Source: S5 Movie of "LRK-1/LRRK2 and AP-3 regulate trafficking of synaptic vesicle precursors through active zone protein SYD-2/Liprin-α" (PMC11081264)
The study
The authors film fluorescently tagged proteins moving in touch receptor neurons of living, anaesthetised C. elegans, and compare wild type with mutants in trafficking genes, to ask how synaptic vesicle proteins and lysosomal proteins are sorted and carried.

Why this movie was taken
It is one of a set of two-colour movies of different genotypes. This animal is an lrk-1(km17) mutant (lrk-1 is the worm orthologue of LRRK2). The view is the neuronal process of a PLM touch neuron near its cell body, which is on the right, so leftward is away from the cell body (anterograde). SNG-1::GFP (green) marks a synaptic vesicle membrane protein; mScarlet::RAB-7 (red, colour inferred from the tag) marks an endolysosomal protein; overlap looks yellow. The two channels were taken one after the other, so a moving particle may appear slightly offset between colours. Imaged at 1.3 frames per second, 208 frames; playback 20 frames per second. L4 worm; no scale bar or clock visible in the supplied frames.

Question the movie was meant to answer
In this mutant, how do the SNG-1 and RAB-7 signals move along the process, and to what extent do they travel together or separately?

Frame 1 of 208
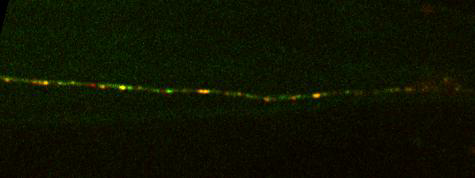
The PLM touch neuron is supplying its long process with membrane proteins made in the cell body. Synaptic vesicle proteins such as SNG-1 (synaptogyrin) leave the Golgi in carriers that the kinesin-3 UNC-104 hauls along microtubules toward the synapses, while dynein brings cargo back. RAB-7 sits on late endosomes and lysosomes, which also move both ways. Work in worms and other animals implicates LRK-1 and the adaptor complex AP-3 in sorting synaptic vesicle proteins away from lysosomal proteins, so this lrk-1 mutant tests whether the two still end up in shared carriers, and whether those carriers move.

Here the process already holds many separate cargo-bearing compartments, strung along it as beads over a fainter, continuous signal. Their composition varies: several of the brightest carry both SNG-1 and RAB-7, including the elongated one at the near edge of the close-up, while a neighbour farther out is mostly SNG-1 and a few others are mostly RAB-7. Sorting therefore looks incomplete rather than absent, though without wild type beside it I cannot call this a defect. Two organelles lying closer than the resolution limit would also appear as one. Shared movement would be stronger evidence of a common carrier, and a single frame cannot show it.

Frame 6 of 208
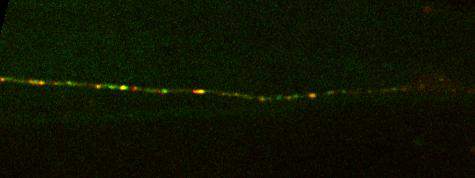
Most of the cargo in this stretch is paused. Over about 4 s, the mostly SNG-1 compartment and the elongated one carrying both markers keep the same spacing. Late in the interval they shift slightly away from the cell body together with the kink in the process, so the neuron was displaced rather than the cargo transported.

One bright compartment carrying both proteins does move relative to these neighbours. It makes a short step toward the cell body, mainly midway through, with SNG-1 and RAB-7 going together. This is better evidence for a shared carrier than overlap alone; dynein is the likely motor, though it is not labelled here. Beside it, on the cell-body side, a RAB-7-rich particle with little SNG-1 becomes distinct by the end. It probably passed or parted from the brighter one, but I cannot trace its origin.

The brief split of several compartments into RAB-7 and SNG-1 ends probably reflects the shift occurring between the two channel exposures, not sorting.

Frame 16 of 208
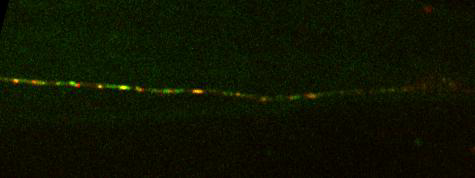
The neuron moves mixed cargo both ways. In the far part of the process, one half of a paired compartment leaves its partner and runs toward the cell body, passing the neighbouring SNG-1 spots in about 3-4 s. The compartment farther out mostly starts later and steps the same way. Both carry SNG-1 and RAB-7, and nearby cargo barely shifts, so this is transport, probably dynein-driven.

Meanwhile the large mixed compartment releases a carrier outward. It holds SNG-1 and RAB-7 together and creeps for about 5 s until it nears the mostly SNG-1 compartment, whose signal therefore looks longer and less compact. Kinesin is the likely motor. The parent stays behind, so only part of its cargo left.

During the longer retrograde run RAB-7 twice appears ahead of SNG-1, yet the two coincide in between. That fits one carrier moving between the two exposures. The SNG-1 spot it ends beside also brightens, probably because the carrier's SNG-1 overlaps resident cargo, though transfer cannot be excluded.

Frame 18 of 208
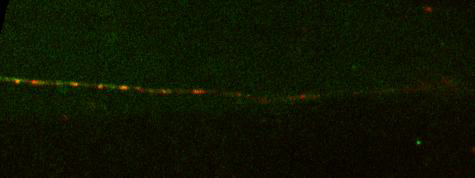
Most cargo stays paused over this roughly 1.5 s: the compartments along the far process, including the large mixed one, keep almost the same spacing. RAB-7 signal falls along the whole neuron and then recovers while SNG-1 falls. Organelles cannot exchange membrane proteins in such unison, so this is probably a brief focus change between the channel exposures and says nothing about sorting.

Position is therefore the safer evidence. Near the far end, an SNG-1 spot and an adjacent RAB-7 spot that looked separate now coincide, which fits one carrier that has slowed or stopped, although two meeting organelles remain possible. The mixed carrier approaching the mostly SNG-1 compartment is no longer separable from it, so it has probably arrived, but the dim signal cannot show whether it stopped.

Closest to the cell body, the RAB-7 peak now lies slightly farther out, with weaker spots around it, while the kink barely moves. This may be a short anterograde step, but the dim SNG-1 cannot show whether it went along.

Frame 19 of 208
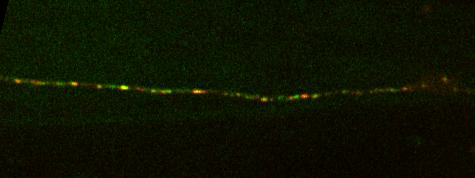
Little new cargo movement occurs in this interval of under a second. The near part of the process simply comes back into focus, showing that it holds a mix of compartments rather than mainly RAB-7. SNG-1 signal returns along its whole length at once while spots outside the neuron fade, which supports the focus explanation over a change in cargo. The paused compartments farther out, including the large mixed one, keep almost the same spacing.

At the kink, one compartment carries both proteins in close register. Toward the cell body, where one bright mixed compartment had lain, a RAB-7-rich piece now sits farther out and an SNG-1-richer piece, still with some RAB-7, stays at the old place. The restored focus therefore supports the short anterograde step suspected a second earlier: part of that compartment, enriched in RAB-7, has probably separated from the rest. A shift between exposures would offset all neighbours the same way, so the differing composition is probably real. Separate and mixed cargo apparently lie side by side, although tightly packed organelles could still mimic mixing.

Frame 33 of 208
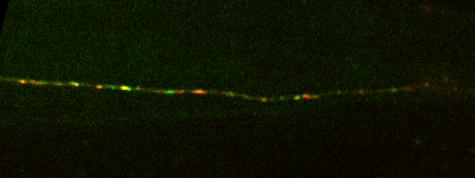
The neuron sends several small carriers outward over these roughly 11 s while most compartments hold still. A dim carrier with SNG-1 and RAB-7 starts beyond the mostly SNG-1 compartment and creeps to the brightest compartment of the far process, which meanwhile rocks a little toward the cell body and back. Another dim mixed carrier goes from just beyond the kink to the large mixed compartment in about 6 s. Both are probably kinesin-driven. At the far end, a mixed compartment creeps toward the cell body for the first few seconds, then stops, as expected for dynein.

The mostly SNG-1 compartment holds RAB-7 on its outer side for most of the interval. At the end that RAB-7 is gone from it and a RAB-7-rich spot with some SNG-1 lies just toward the cell body. The simplest reading is that the mixed carrier which had come out from the large compartment waited here and has now turned back, leaving resident SNG-1 behind; I cannot exclude a different carrier.

Between the kink and the cell body, an outer mixed spot creeps toward its SNG-1-rich neighbour and nearly joins it.

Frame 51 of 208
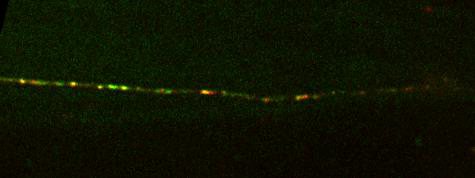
The neuron sends a bright mixed carrier out and then back. It leaves the brightest compartment of the far process, runs outward with SNG-1 and RAB-7 together and reaches the next paused compartment in about 5 s. After about 2 s there it turns and creeps back, covering roughly half the distance by the end. The return signal is richer in SNG-1 but still holds RAB-7, so it explains the SNG-1-rich material between the two paused compartments. The reversal suggests that kinesin and dynein both serve this cargo, though neither is labelled.

The RAB-7-rich spot beside the mostly SNG-1 compartment runs toward the cell body and in about 4 s reaches the large mixed compartment, where it can no longer be resolved. It carries SNG-1 too, in a proportion like that of the large compartment, so this is mixed cargo leaving resident SNG-1 behind rather than endolysosomal cargo alone. Fusion, docking and passage are all possible.

The large compartment itself shifts toward the cell body in the last 2-3 s with both proteins, while the kink moves much less. RAB-7 lies at its leading side, which could reflect subdomains, adjoining organelles or motion between exposures.

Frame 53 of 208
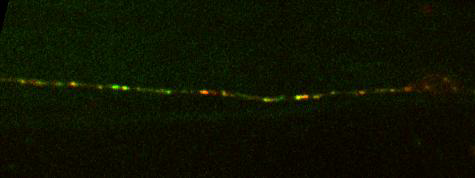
The neuron transports only one carrier that I can resolve in this roughly 1.5 s. Between the two paused compartments farther out, the carrier that had turned back keeps moving toward the brightest compartment it came from, so the SNG-1-rich stretch shortens to a compact spot on its cell-body side. Its RAB-7 is weak here, and the far process is also dimming.

The large mixed compartment, which had just shifted toward the cell body, is essentially stationary again, so that move was brief. Its RAB-7 still extends to the cell-body side now that it has stopped, which makes motion between exposures a less likely explanation than subdomains or adjoining organelles.

The cell body and near process come into view, RAB-7 first and SNG-1 next, along the whole region at once. As before, that is refocusing, not delivery. It does show RAB-7-bearing spots in the cell body, probably part of the somatic endolysosomal pool, with weaker SNG-1 among them. Whether retrograde carriers feed that pool is not visible here.

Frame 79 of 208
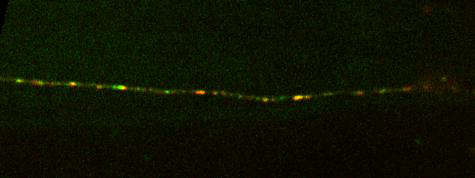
The neuron moves several mixed carriers in short steps over these 20 s, mostly away from the cell body. The large mixed compartment steps slightly outward in the first 6 s or so, its SNG-1 and RAB-7 together, then holds. The small mostly SNG-1 spot beside it barely moves, so this is transport, partly undoing the earlier retrograde step. A small mixed carrier also creeps outward to it from the kink side in the first 10 s.

Farther out, the carrier that had turned back becomes inseparable from the brightest compartment. Together they shift slightly toward the cell body, then go outward in about 3-4 s and pause for more than 10 s with both proteins overlapping. In the last second or so the combined signal starts toward the cell body again, RAB-7 ahead. Because RAB-7 leads only as it moves, motion between the exposures explains this more simply than two unmixed organelles. Repeated reversals suggest kinesin and dynein are both bound, though neither is labelled.

Between the kink and the cell body, a spot carrying both proteins moves outward at about 14-15 s to abut the bright mixed compartment, which stays paused.

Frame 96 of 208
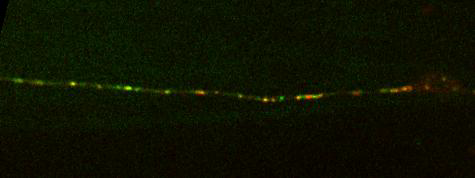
The neuron carries several mixed carriers toward the cell body over these roughly 13 s, while most cargo stays paused. The combined compartment farther out runs that way in the first 2-3 s, then stops. Its two signals coincide once it stops, as expected for one carrier imaged in sequence. Some SNG-1 trails behind and later fades, and a smaller spot settles just ahead, so part of the cargo may have separated. Between the large mixed compartment and the kink, a small carrier with both proteins jumps toward the kink within about 1-2 s.

Close to the cell body, a dimmer carrier with RAB-7 and less SNG-1 creeps inward for most of the interval and nears the mouth of the cell body. Retrograde delivery to the soma is likely, but its entry is not seen.

The bright mixed compartment beside the kink holds still until the last 2-3 s. RAB-7 then appears in the gap between it and a small, stationary SNG-1-bearing spot toward the cell body. Probably some of its cargo has moved out retrogradely. Refocusing brightens the cell body and near process at that moment, so their stronger signal is not evidence of delivery.

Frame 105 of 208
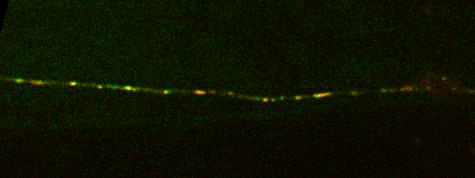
The neuron moves a carrier out of the bright compartment beside the kink and on toward the cell body. Its RAB-7 crosses the gap in under a second, appearing on the far side of the small SNG-1-bearing spot. This supports my retrograde reading over an arrival from the cell body. SNG-1 now fills the gap just behind RAB-7, and within another 1.5 s the two largely coincide, as expected for one mixed carrier moving between exposures. It then slips slightly outward and stays as an elongated signal over the small spot; docking, fusion and close packing are all possible. The compartment left beside the kink still holds both proteins, so only part of its cargo left.

Just beyond the kink, a small mixed carrier creeps outward over about 4 s, then stops, probably driven by kinesin. Larger compartments farther out stay paused. Shared cargo in this mutant thus moves both ways at once, in short runs. Dimming near the cell body is probably defocus.

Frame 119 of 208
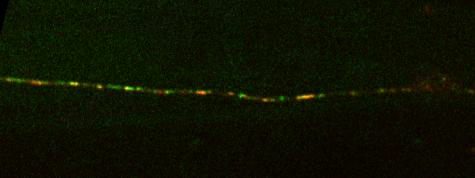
The neuron makes its longest run so far: a carrier leaves the brightest compartment of the far process and travels toward the cell body, past the mostly SNG-1 compartment and the large mixed one. In about 8 s it covers most of the distance to the kink, slowing after the first 5 s. It is the SNG-1-rich spot that meets a paused mixed spot beyond the kink and then lies on its cell-body side. RAB-7 travels with it, dimmer and ahead while it is fast, as expected for one mixed carrier imaged in sequence. Dynein is the likely motor, and resident compartments evidently do not block it.

The carrier that had left the bright compartment beside the kink meanwhile reverses. Over about 4 s the elongated mixed cargo runs back outward, RAB-7 ahead of SNG-1, then pauses with the two better aligned. A few seconds later it and the remaining compartment are no longer separable. Neighbours hold still, so this is probably kinesin-driven. A small SNG-1-bearing spot is left on the cell-body side and drifts slightly outward, which argues against complete fusion with it.

At the far end a mixed compartment also starts outward in the last few seconds.

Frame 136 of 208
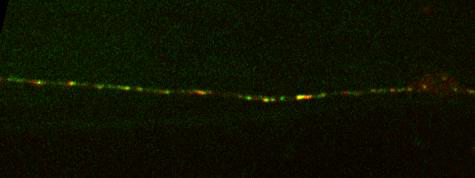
The neuron carries a small mixed carrier outward while most larger cargo stays paused. The carrier just beyond the kink hardly moves at first, then runs away from the cell body and within about 6 s from the start lies against the large mixed compartment. SNG-1 and RAB-7 travel together at similar strength. The move is probably kinesin-driven; docking or fusion is unclear.

The long-running retrograde carrier completes its trip: its SNG-1-rich spot reaches the mixed compartment at the kink within about 2 s, and SNG-1 brightens there. About 4 s later cargo steps back out from the kink over 1-2 s, RAB-7 ahead, and settles as an SNG-1-rich spot that also holds RAB-7. The same carrier has probably turned back, although some of the resident's cargo could have left instead.

In the bright compartment that the other carrier had rejoined, SNG-1 becomes concentrated on the outer side and RAB-7 toward the cell body, for about 7 s without moving. Motion between exposures cannot easily explain that; adjoining organelles or subdomains could. The SNG-1-rich spot next to it also stays put with little RAB-7.

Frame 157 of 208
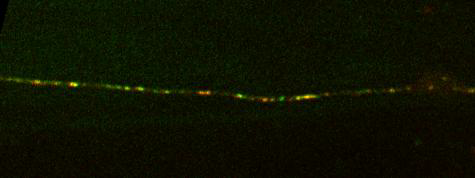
The neuron sends cargo both ways from the large RAB-7-rich compartment over these roughly 16 s. A carrier with SNG-1 and dim RAB-7 leaves outward and in about 6 s passes the mostly SNG-1 compartment to near the brightest one. Almost at once a RAB-7-rich particle with no detectable SNG-1 leaves the opposite side and creeps toward the kink for about 7 s. The parent stays in place and is richer in RAB-7. This is the clearest separate movement so far.

Farther out, a mixed compartment that had been still since the start leaves outward and in about 3 s joins the next one, RAB-7 ahead on the way and the two coinciding once it stops. Kinesin probably drives the outward runs. At the far end a RAB-7-rich carrier with some SNG-1 comes in toward the cell body.

Near the kink, a RAB-7-rich carrier from the cell-body side reaches the bright compartment in about 8 s. Mixed cargo there then shifts toward the cell body, leaving a small piece that holds both proteins, and partly backs up, as packed organelles would. Just beyond the kink, the SNG-1-rich spot creeps outward for about 9 s, then stops; it carries RAB-7 too.

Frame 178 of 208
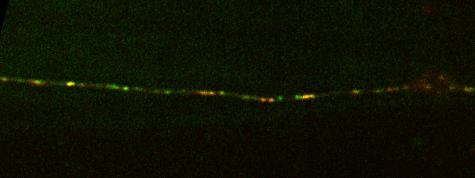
The neuron keeps exchanging mixed carriers between compartments over these roughly 16 s. From the bright compartment near the kink, a small piece with both proteins goes outward in about 4 s. It passes the SNG-1-rich spot, which stays distinct, and reaches the inner of the two compartments at the kink, where RAB-7 then rises by more than half. Arrival explains that RAB-7 gain better than bleaching or loss of SNG-1. Another mixed carrier leaves this neighbourhood toward the cell body.

Just beyond the kink, the SNG-1-rich carrier lingers for about 8 s, moves outward over 3-5 s and pauses short of the large RAB-7-rich compartment. It carries RAB-7 too, and dimmer SNG-1 stays behind. From the far side, a small mixed carrier comes in stepwise toward the cell body, reaches that compartment and by the end emerges on its inner edge, so the two carriers face each other.

At the far end, a RAB-7-rich carrier with some SNG-1 runs outward through a paused compartment, then slows. The bright compartment near the kink again resolves into an SNG-1-rich outer piece and a mixed remainder, which supports several packed organelles.

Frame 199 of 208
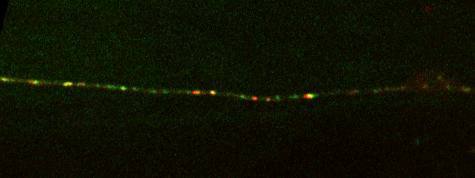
The neuron lets two mixed carriers cross beside the large RAB-7-rich compartment beyond the kink. A bright one, which had come in from the far side, continues toward the cell body. The dimmer SNG-1-rich one waiting there goes on outward and merges with the compartment in about 4 s. They overlap for one frame and keep their relative brightness, so passing is more likely than collision and turning back. The bright carrier pauses for about 3 s, then reverses and creeps outward over about 6 s, RAB-7 ahead at times.

Meanwhile the compartment divides into two RAB-7-rich pieces, both with some SNG-1. The outer one shifts out and partly settles back. The inner one drifts toward the returning carrier, and they become one bright, steady spot. Exchange of cargo is plausible, but fusion is not shown.

At the kink, the outer paused compartment leaves outward in the last 6 s, moving farther than its neighbours. It is RAB-7-rich with less SNG-1; kinesin is the likely motor. A faint mixed carrier also creeps from nearer the cell body to the bright compartment near the kink. There, two pieces join in the last second or two and start outward, RAB-7 ahead, as motion between exposures would give.

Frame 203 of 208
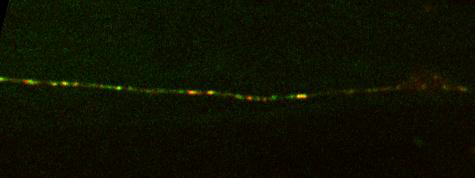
The neuron sends another mixed carrier outward, this time from a bright compartment in the far process. The carrier separates within about 1.5 s, with RAB-7 ahead of SNG-1. By the end it has nearly stopped and the two signals coincide, which fits one shared carrier moving between exposures, probably driven by kinesin. Mixed cargo stays behind, so only part of the compartment left.

Near the kink, the bright compartment also steps slightly outward at first, while the SNG-1-rich spot next to the kink holds still. SNG-1 reaches the position where RAB-7 had been, and the two stay together, again as expected for one mixed unit moving between exposures. The compartment's later shift is mostly displacement of the whole neuron.

At the kink, the small mixed compartment spreads into two dim spots, so a little cargo may be leaving outward, though the signal is near the noise.

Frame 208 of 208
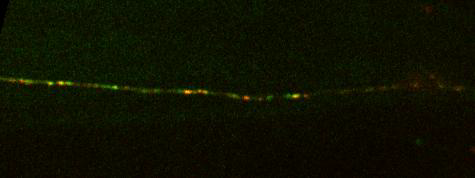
The neuron ends the movie by splitting the bright compartment between the kink and the cell body. A RAB-7-rich piece with little SNG-1 stretches off its cell-body side, is distinct within about 2-3 s, then holds there, while a mixed compartment with more SNG-1 stays put apart from a small outward shift of the whole neuron. Moving against that shift, the piece was probably pulled by dynein. The split supports my earlier view that this bright spot held several adjoining organelles, although fission of one mixed organelle is possible.

Just beyond the kink, a compartment carrying both proteins creeps outward faster than its neighbours, nearly closing the gap to the large RAB-7-rich one. Fusion is not shown.

Across the movie, this lrk-1 process moves SNG-1 and RAB-7 together in many short runs both ways, yet also separately. The shared runs fit incomplete sorting, but without wild type here I cannot say how much comes from losing LRK-1.

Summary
The touch neuron ships membrane proteins from its cell body along microtubules. In other work, UNC-104 carries synaptic vesicle proteins outward, dynein brings cargo back, and LRK-1 with AP-3 controls which proteins enter synaptic vesicle carriers (PMC5716593). In mammalian axons, synaptic vesicle precursors and lysosomes travel as distinct organelles (PMC7478246).

In this lrk-1 process, most cargo was paused at any moment over about 160 s, with short runs both ways from the start. At about 4-12 s, mixed SNG-1/RAB-7 carriers ran toward the cell body at the far end while another left the large mixed compartment outward; one, probably the same, returned at about 25-29 s. A carrier left the brightest far compartment at about 25 s, reached the next one and came back by about 41 s. From about 72 to 91 s, mixed cargo left the bright compartment between kink and cell body, then returned. The longest run, at about 83-92 s, took a mixed carrier from the brightest far compartment past the large one to the kink. At about 109-117 s the large compartment released a mixed carrier outward and a RAB-7-only particle inward. Two mixed carriers crossed beside it at about 137 s. Near the end, RAB-7-rich cargo left the kink, and a RAB-7-rich piece split from the bright compartment. Simultaneous brightness changes along the neuron reflected focus, not delivery.

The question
SNG-1 and RAB-7 move in short, interrupted runs in both directions, and in this mutant mostly together. Nearly every run that could be followed carried both, including retrograde runs (frames 12-16, 33-38, 108-121), outward runs (34-40, 122-126, 153-157, 200-203) and out-and-back trips (34-55, 94-119). Proportions differ, and RAB-7 leads in either direction but coincides with SNG-1 at the stop, as expected for one carrier imaged sequentially. Separate movement is rarer: a particle with RAB-7 and no detectable SNG-1 crept toward the kink in frames 143-152, and a RAB-7-rich piece split off in frames 203-208. An SNG-1-rich spot beside the kink kept little RAB-7 throughout and did not run.

When moving signals are paired, SNG-1 lies beside about 50-65% of moving RAB-7 signals here, against 6-14% by chance and 15-30% in the wild-type movie of the same markers. About 80% of moving SNG-1 has RAB-7 beside it in both movies. This fits poorer separation of the two proteins without LRK-1. But it is one animal each, wild-type cargo is also partly mixed, and dim SNG-1 against the wild-type background may be missed, so counts over many animals are needed.

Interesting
1. Carriers reverse. Mixed cargo left a compartment and came back within about 20 s in the far process (frames 34-55) and near the kink (frames 94-119). Kinesin and dynein may both be bound; purified kinesin-3 and dynein on vesicles reverse without other regulators (PMC10662051). I am confident of the reversals, but not of the motors or of any link to lrk-1. Compare reversal rates in wild type, lrk-1 and lrk-1 with reduced UNC-104 or dynein.

2. Carriers often stop beside the same paused compartments, especially the large RAB-7-rich one (frames 30-38, 122-136, 176-184), yet others pass it (frames 112-114, 176-180). Residents are therefore not simple roadblocks; local microtubule ends or brief tethering may decide who stops, and contact might allow exchange. RAB-7 rose at a kink compartment when a carrier arrived (frames 156-166), but overlap alone could explain that. Mark microtubule ends, and photoconvert SNG-1 in one carrier to see whether it enters the resident.

3. The bright compartment near the kink repeatedly resolves into pieces of different composition (frames 16-33, 119-136, 160-178, 203-208). It is probably several packed organelles, though fission of one is possible, so static overlap would overstate mixing. I am moderately confident. Simultaneous two-colour super-resolution or correlative electron microscopy would test this.

